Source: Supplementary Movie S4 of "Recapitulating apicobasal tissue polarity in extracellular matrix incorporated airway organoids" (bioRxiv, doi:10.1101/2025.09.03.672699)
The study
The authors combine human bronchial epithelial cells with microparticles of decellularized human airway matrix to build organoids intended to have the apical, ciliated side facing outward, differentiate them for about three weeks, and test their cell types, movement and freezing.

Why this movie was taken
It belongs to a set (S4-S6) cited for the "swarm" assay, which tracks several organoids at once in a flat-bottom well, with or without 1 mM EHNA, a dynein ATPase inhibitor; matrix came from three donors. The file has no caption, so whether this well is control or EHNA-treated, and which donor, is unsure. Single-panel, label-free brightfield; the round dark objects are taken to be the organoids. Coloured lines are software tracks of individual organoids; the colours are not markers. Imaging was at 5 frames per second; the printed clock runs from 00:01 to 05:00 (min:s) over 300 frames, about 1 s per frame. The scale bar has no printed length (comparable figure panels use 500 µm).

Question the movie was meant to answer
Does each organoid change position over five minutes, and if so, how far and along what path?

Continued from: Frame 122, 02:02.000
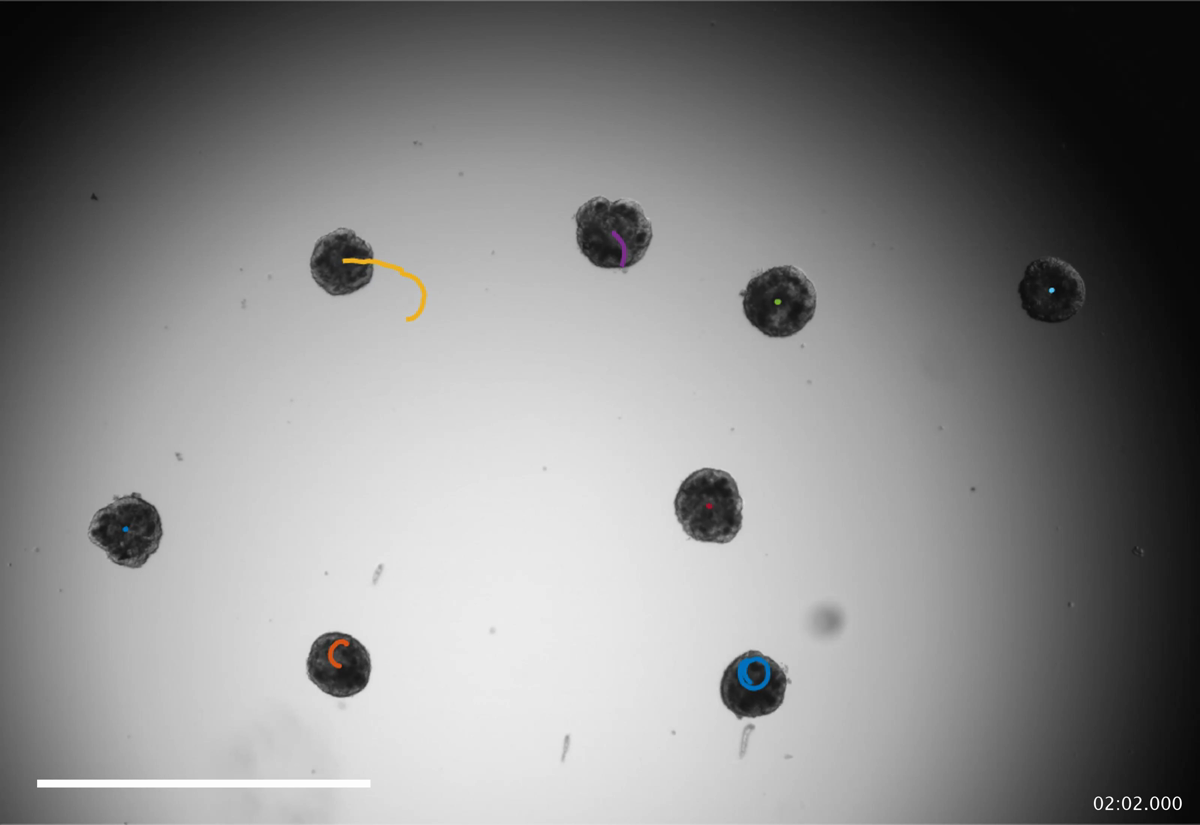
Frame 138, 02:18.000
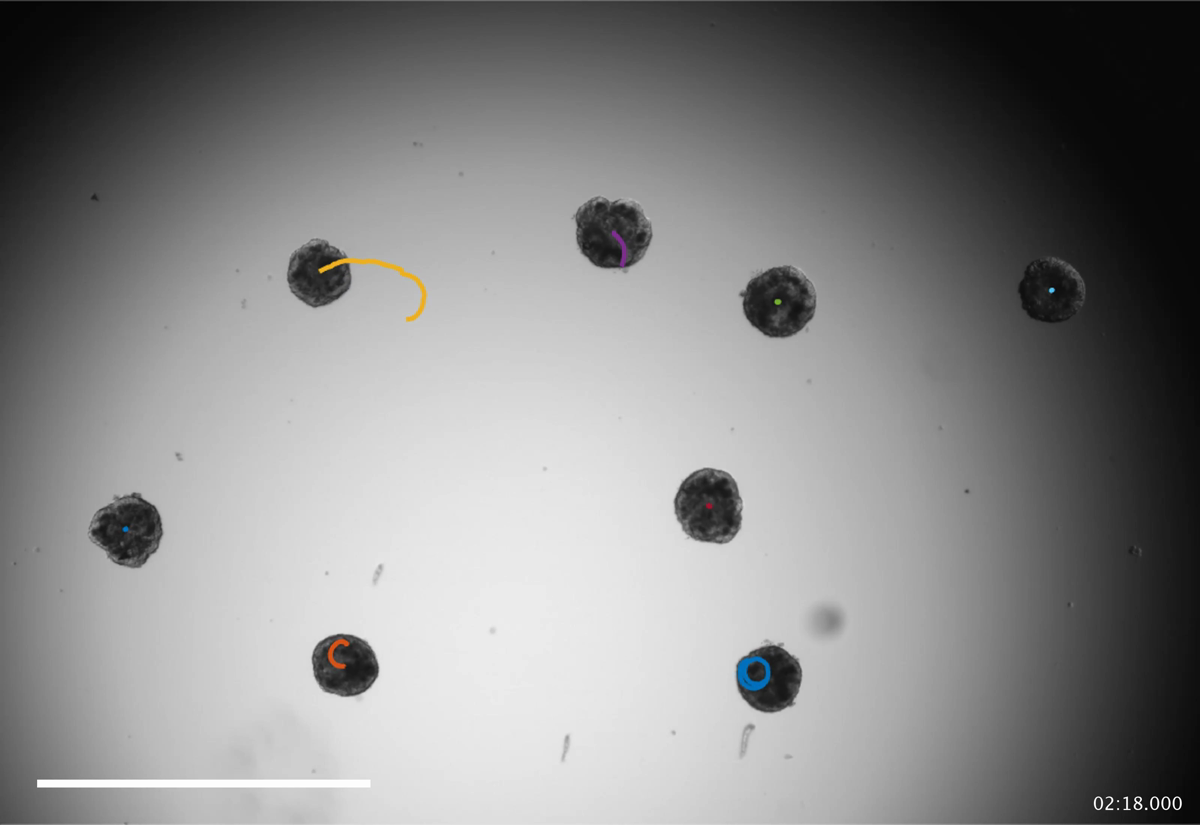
The lower-left organoid resumes moving, so its earlier stall was a pause rather than a permanent loss of drive. It creeps sideways toward the lowest organoid at about 0.5 µm/s (if the bar is 500 µm), well under half its former speed, while its body turns about 25° counterclockwise. Travel and spin restart together, and its path continues the earlier arc, which suggests that the same ciliated patches regained useful drive. Its visible face has not changed, so easing floor contact or recovering beat explains this better than a tilt.

The upper-left organoid cruises steadily at about 2.4 µm/s and bends only slightly counterclockwise, its body turning by less than 10°, so torque is weak beside its thrust. The lowest organoid continues its second lap at about 1.7 µm/s while its body spins about 70°, consistent with a stable body-fixed drive. It travels against slow particles drifting on the far side, so flow does not carry it.

The notched organoid and the other four remain in place. Whether adhesion, balanced beating or inhibition holds them is unresolved.

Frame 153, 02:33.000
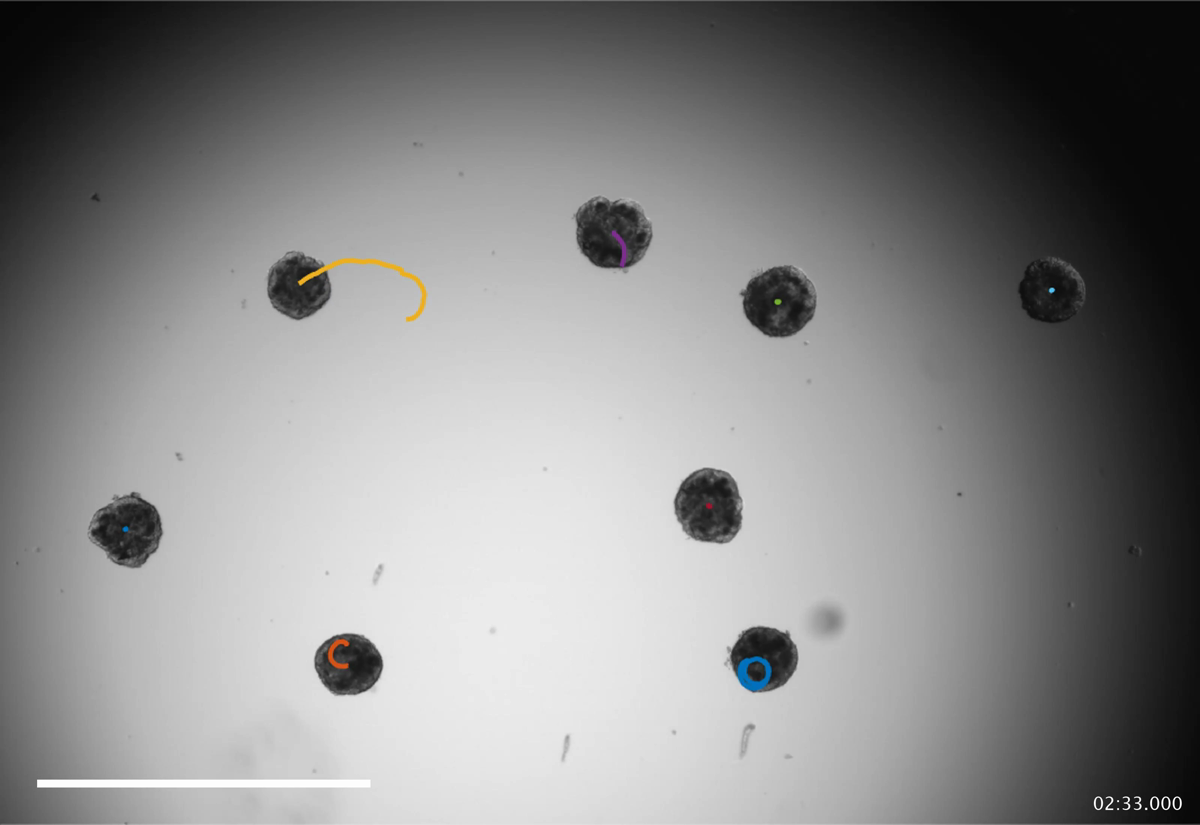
The swimmers differ in strength of drive rather than in losing one half of it. The lower-left organoid creeps only about 6 µm in 15 s (if the bar is 500 µm), and its body turns only about 15° counterclockwise. Its thrust and torque are therefore weak together, in about the proportion seen when it swam faster, so the resumption noted earlier stays feeble. Slower beating or drag against the floor could scale both down at once. A faint loose particle just outside its rim shifts round it in the same direction.

The lowest organoid follows its established loop at about 2.2 µm/s, faster again on the side of the loop where it also sped up last time, and its body spins about 90°. The upper-left organoid cruises at about 2.4 µm/s on a nearly straight line with almost no spin, so its torque is minimal while thrust is strong. A far-side particle drifts partly the same way, but more slowly, and debris near this organoid stays put, so self-propulsion remains likelier.

The notched organoid and the other four hold position with no clear spin. Treatment remains undecided.

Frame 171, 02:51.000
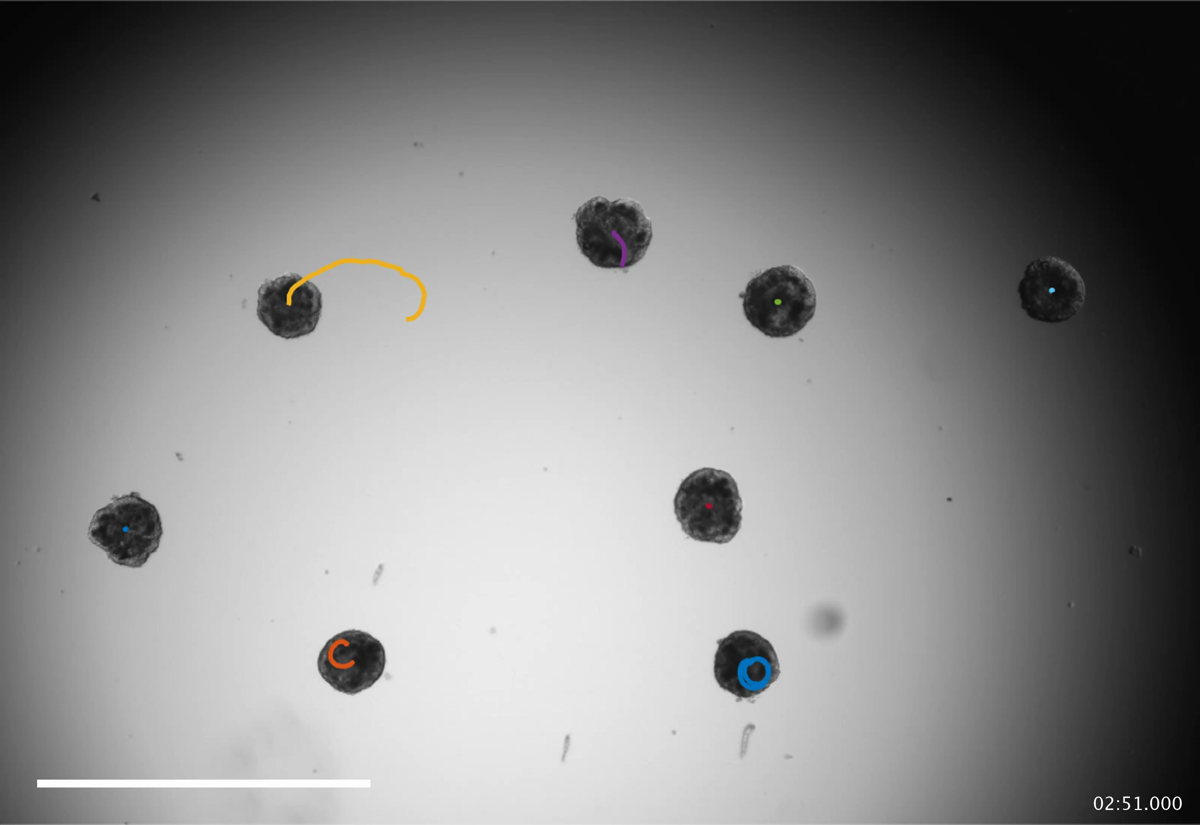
Torque returns in the upper-left organoid: after its nearly straight run it bends roughly 40–50° counterclockwise, and its mottled interior and rim lobe rotate by a matching 45° or so. Its body therefore turns with its course, as in the lowest organoid. It slows only modestly, to about 2 µm/s (if the bar is 500 µm), so the twist had eased for a time rather than being lost. A change in how the same ciliated patches meet the floor or the medium could re-engage it. Debris beside it stays put while a distant far-side particle drifts mainly sideways at about 1 µm/s, so flow is unlikely to cause this turn.

The lowest organoid carries its rim projections through about 90° in 18 s and stays on its established loop, further evidence of stable, body-fixed thrust and torque. The lower-left one creeps about 8 µm along its counterclockwise arc while its body turns about 25°, so weak push and weak twist still come together.

The notched organoid and the other four remain still. Treatment remains undecided.

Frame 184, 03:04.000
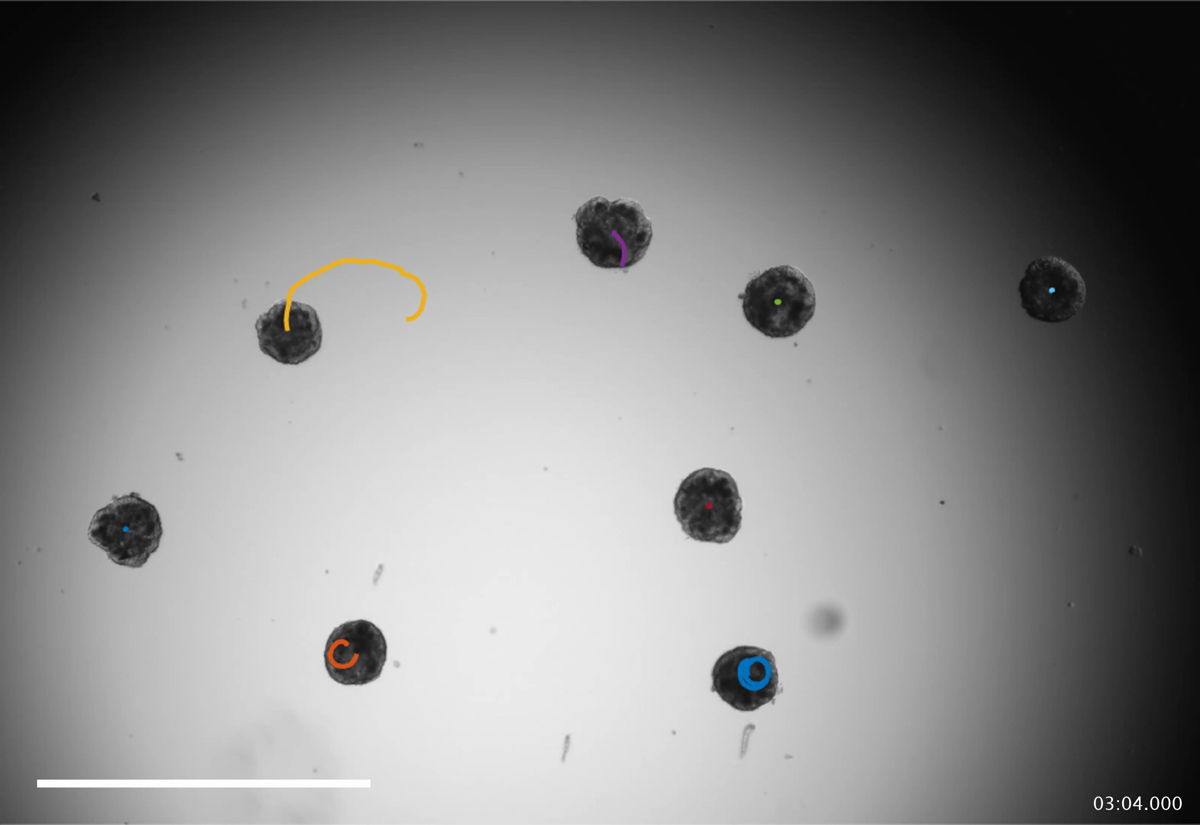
The swimming organoids regain drive: the upper-left one reaches about 3 µm/s (if the bar is 500 µm), its fastest yet, on a nearly straight course with only a slight counterclockwise bend. Its spin has dropped again as its speed rose, so thrust has strengthened or become better aligned with travel while twist eased. It moves at a steep angle to slowly drifting far-side particles, so flow does not explain it.

The lower-left organoid extends its counterclockwise arc by about 13 µm, doubling its speed to about 1 µm/s, and its spin speeds up with it. Renewed thrust and torque in the same proportion suggest one fixed set of ciliated patches working harder, or freed from drag. A loose particle now lies across a clear gap beside it and moves along with it, perhaps held by mucus or by ciliary flow.

The lowest organoid stays on its loop at about 1.6 µm/s as its projections swing roughly 60°, consistent with body-fixed drive. The other five remain still, and treatment remains undecided.

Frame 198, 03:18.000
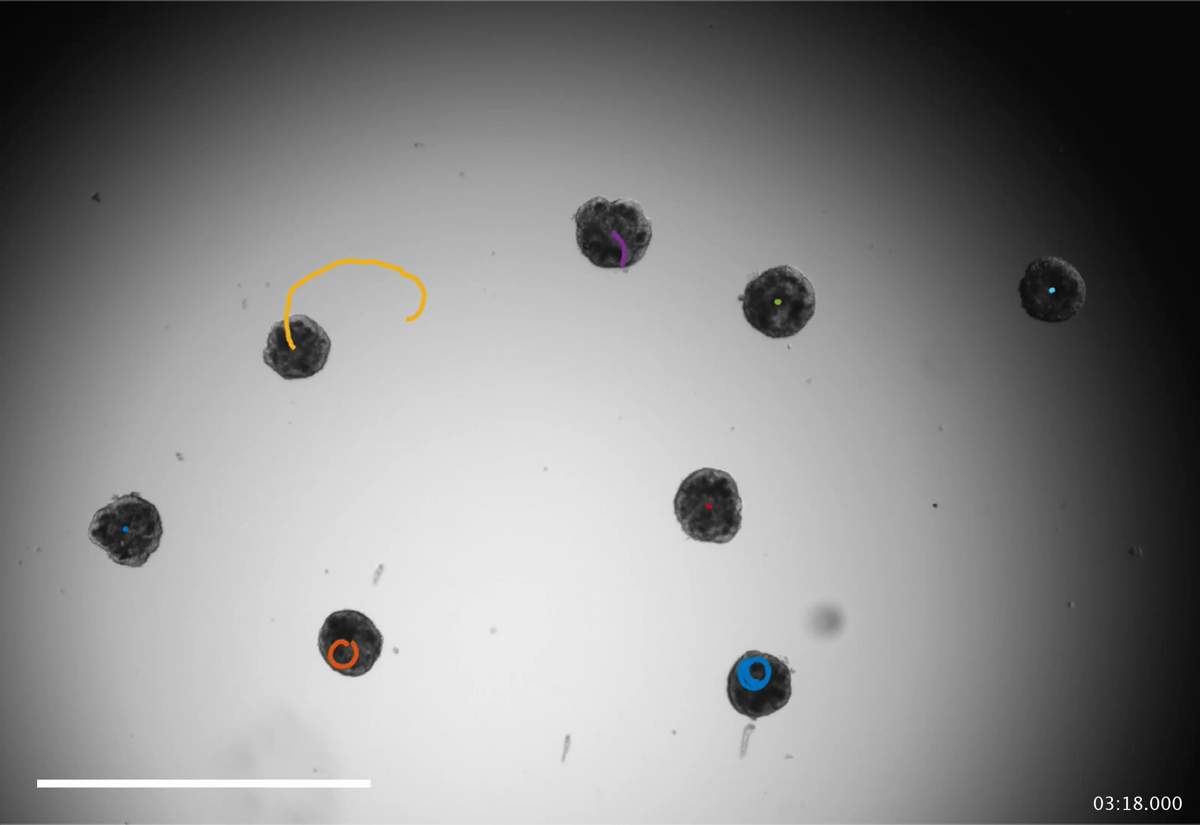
The lower-left organoid nearly closes a small counterclockwise loop after its slow and paused phases, moving at about 1.3 µm/s (if the bar is 500 µm) as its body turns about 55°. A path that stays roughly circular while speed varies shows that thrust and torque rise and fall together, as expected in viscous medium when one fixed pattern of ciliated patches sets the curvature. In other human airway spheroids, too, path curvature is described by the ratio of spin to speed (PMC12467051). The loose particle beside it travels with it while nearby debris stays put, so mucus tethering or local ciliary flow probably carries that particle.

The upper-left organoid does the opposite: it slows to about 2 µm/s while its spin rises, and bends counterclockwise toward the group's interior, partly against drifting far-side particles, so self-propulsion remains likely. The lowest organoid stays on its loop at about 1.7 µm/s, its projections swinging roughly 60°. The other five remain still; treatment remains undecided.

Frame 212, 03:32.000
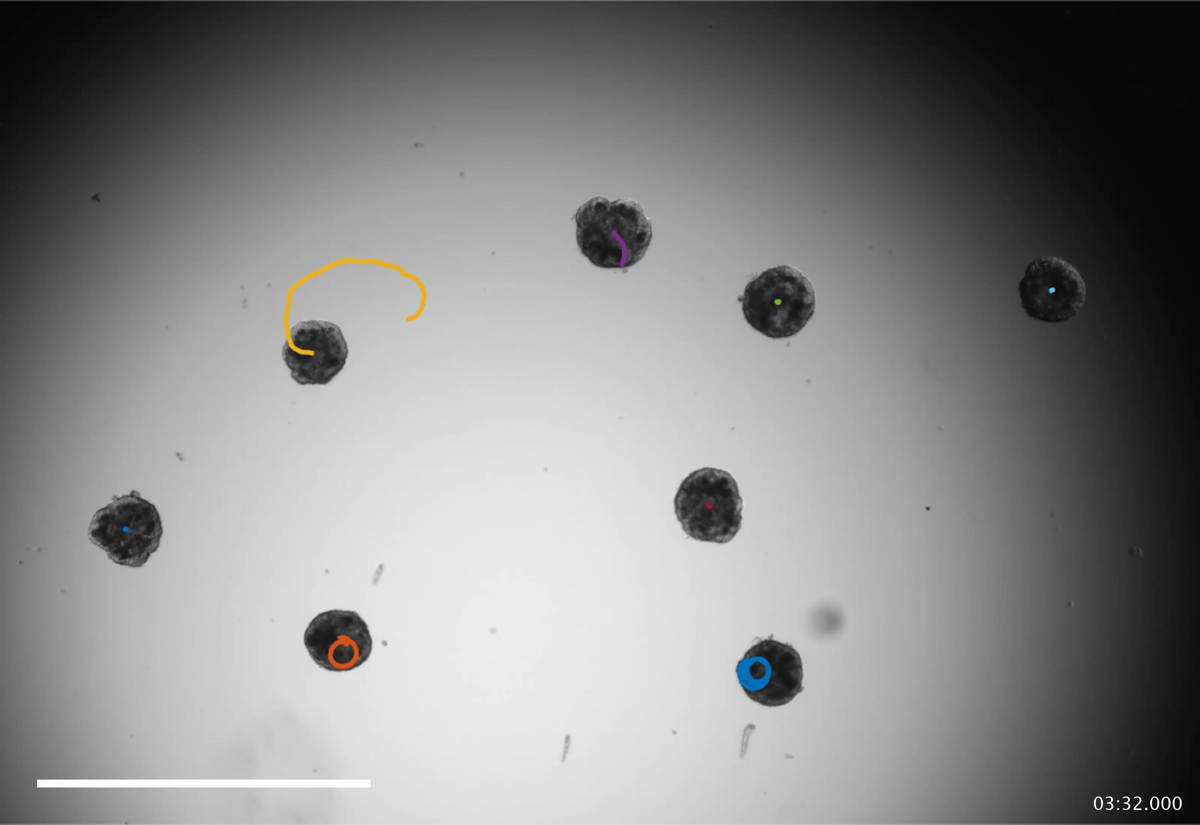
The upper-left organoid's torque keeps bending its course, turning it further counterclockwise into nearly sideways travel across the group's interior at about 2 µm/s (if the bar is 500 µm), while its body rotates about 40°. It now swims nearly opposite to a slowly drifting far-side particle, so flow cannot carry it. Its path is becoming a wide, uneven loop back toward its starting area: about 400 µm travelled for roughly 150 µm of net displacement. Having turned almost once round, it shows nearly the same face as at the start, so its patches have probably kept their place on the body. Its uneven curvature may come from how they meet the floor and medium as it turns.

The lower-left organoid closes its small loop in the first several seconds, then slows to a creep of about 0.5 µm/s. Its body turns about 50° over the interval, yet the loose particle beside it hardly changes bearing. That disfavours rigid attachment; a slack mucus link or local ciliary flow fits better. Its spin falls with its travel, so floor contact or weaker beating fits this slowing.

The lowest organoid continues its loop at about 2 µm/s, its body spinning about 70°, so its body-fixed drive persists. The other five remain still, and treatment undecided.

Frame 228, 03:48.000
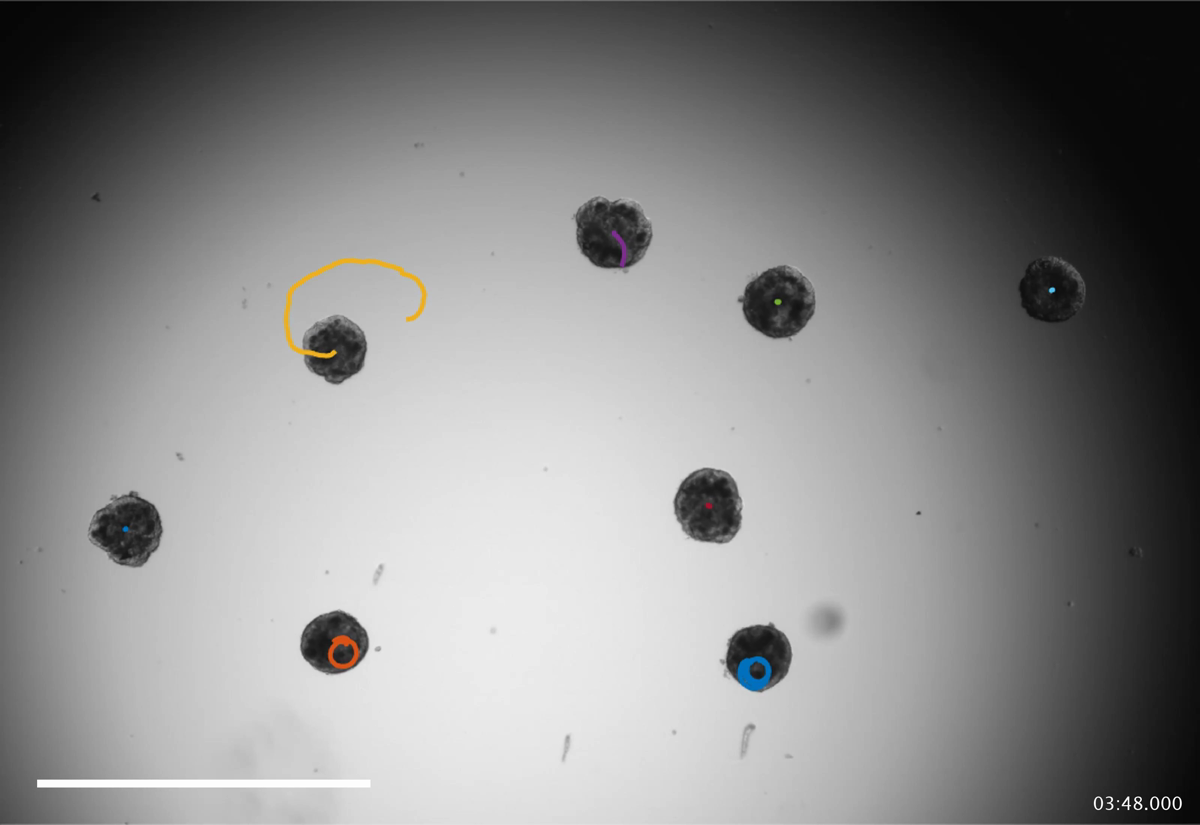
The lowest organoid's steady drive carries it around the inner side of its familiar loop at roughly 1.8 µm/s (if the bar is 500 µm), turning from heading toward the group's centre to moving sideways. Its rim projections swing about 90–100° counterclockwise in 16 s, slightly faster than before, so ciliary torque shows no sign of tiring after several laps.

The upper-left organoid continues into the group's interior, opposite to the far-side drift. It starts at about 2.5 µm/s, then slows to roughly half that as it bends counterclockwise again. Here turning outlasts speed, so push and twist do not simply scale together; a tilt that aims some ciliary thrust vertically would explain this better than a uniform fall in beating.

The lower-left organoid creeps about 6 µm, starting to retrace its loop, while its loose particle keeps pace and nearby floor debris stays put. Its drive is weak or hindered, not absent. The other five remain still; treatment remains undecided.

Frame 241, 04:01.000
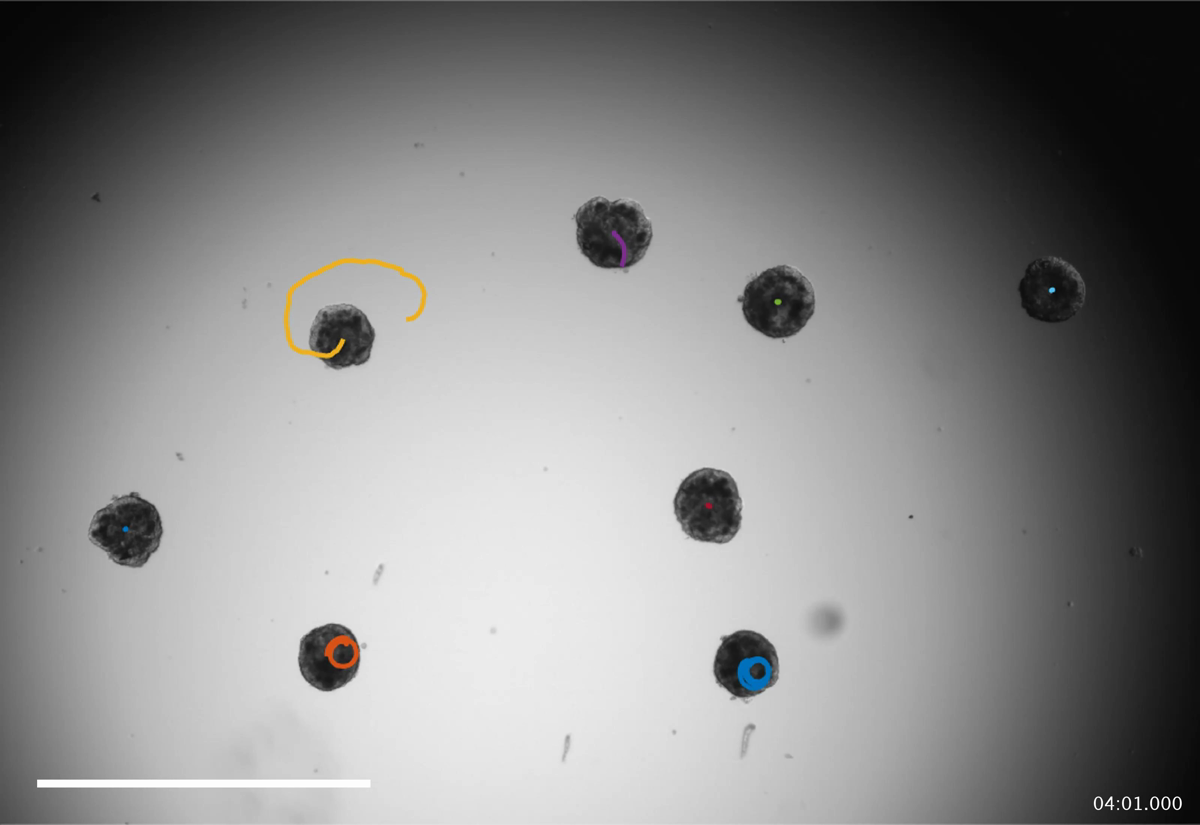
The lower-left organoid regains useful thrust and starts a second lap on its small loop. It accelerates from a creep to an average of about 1.8 µm/s (if the bar is 500 µm), retracing the loop's outer side as its oval outline reorients. Returning to the same curve after a pause suggests its ciliated patches kept their arrangement while drive or floor contact changed. Its loose particle follows and now swings some 20–25° counterclockwise around it, unlike the last pause; a mucus tether or ciliary swirl could do this, while nearby floor debris stays put.

The upper-left organoid turns almost in place for several seconds, then speeds up to about 2 µm/s, heading up into its own earlier loop and against the far-side drift. Turning again outlasts speed, fitting a tilt that re-aims its thrust.

The lowest organoid continues at about 1.6 µm/s, its rim projections swinging roughly 50–60°. The other five remain still; treatment remains undecided.

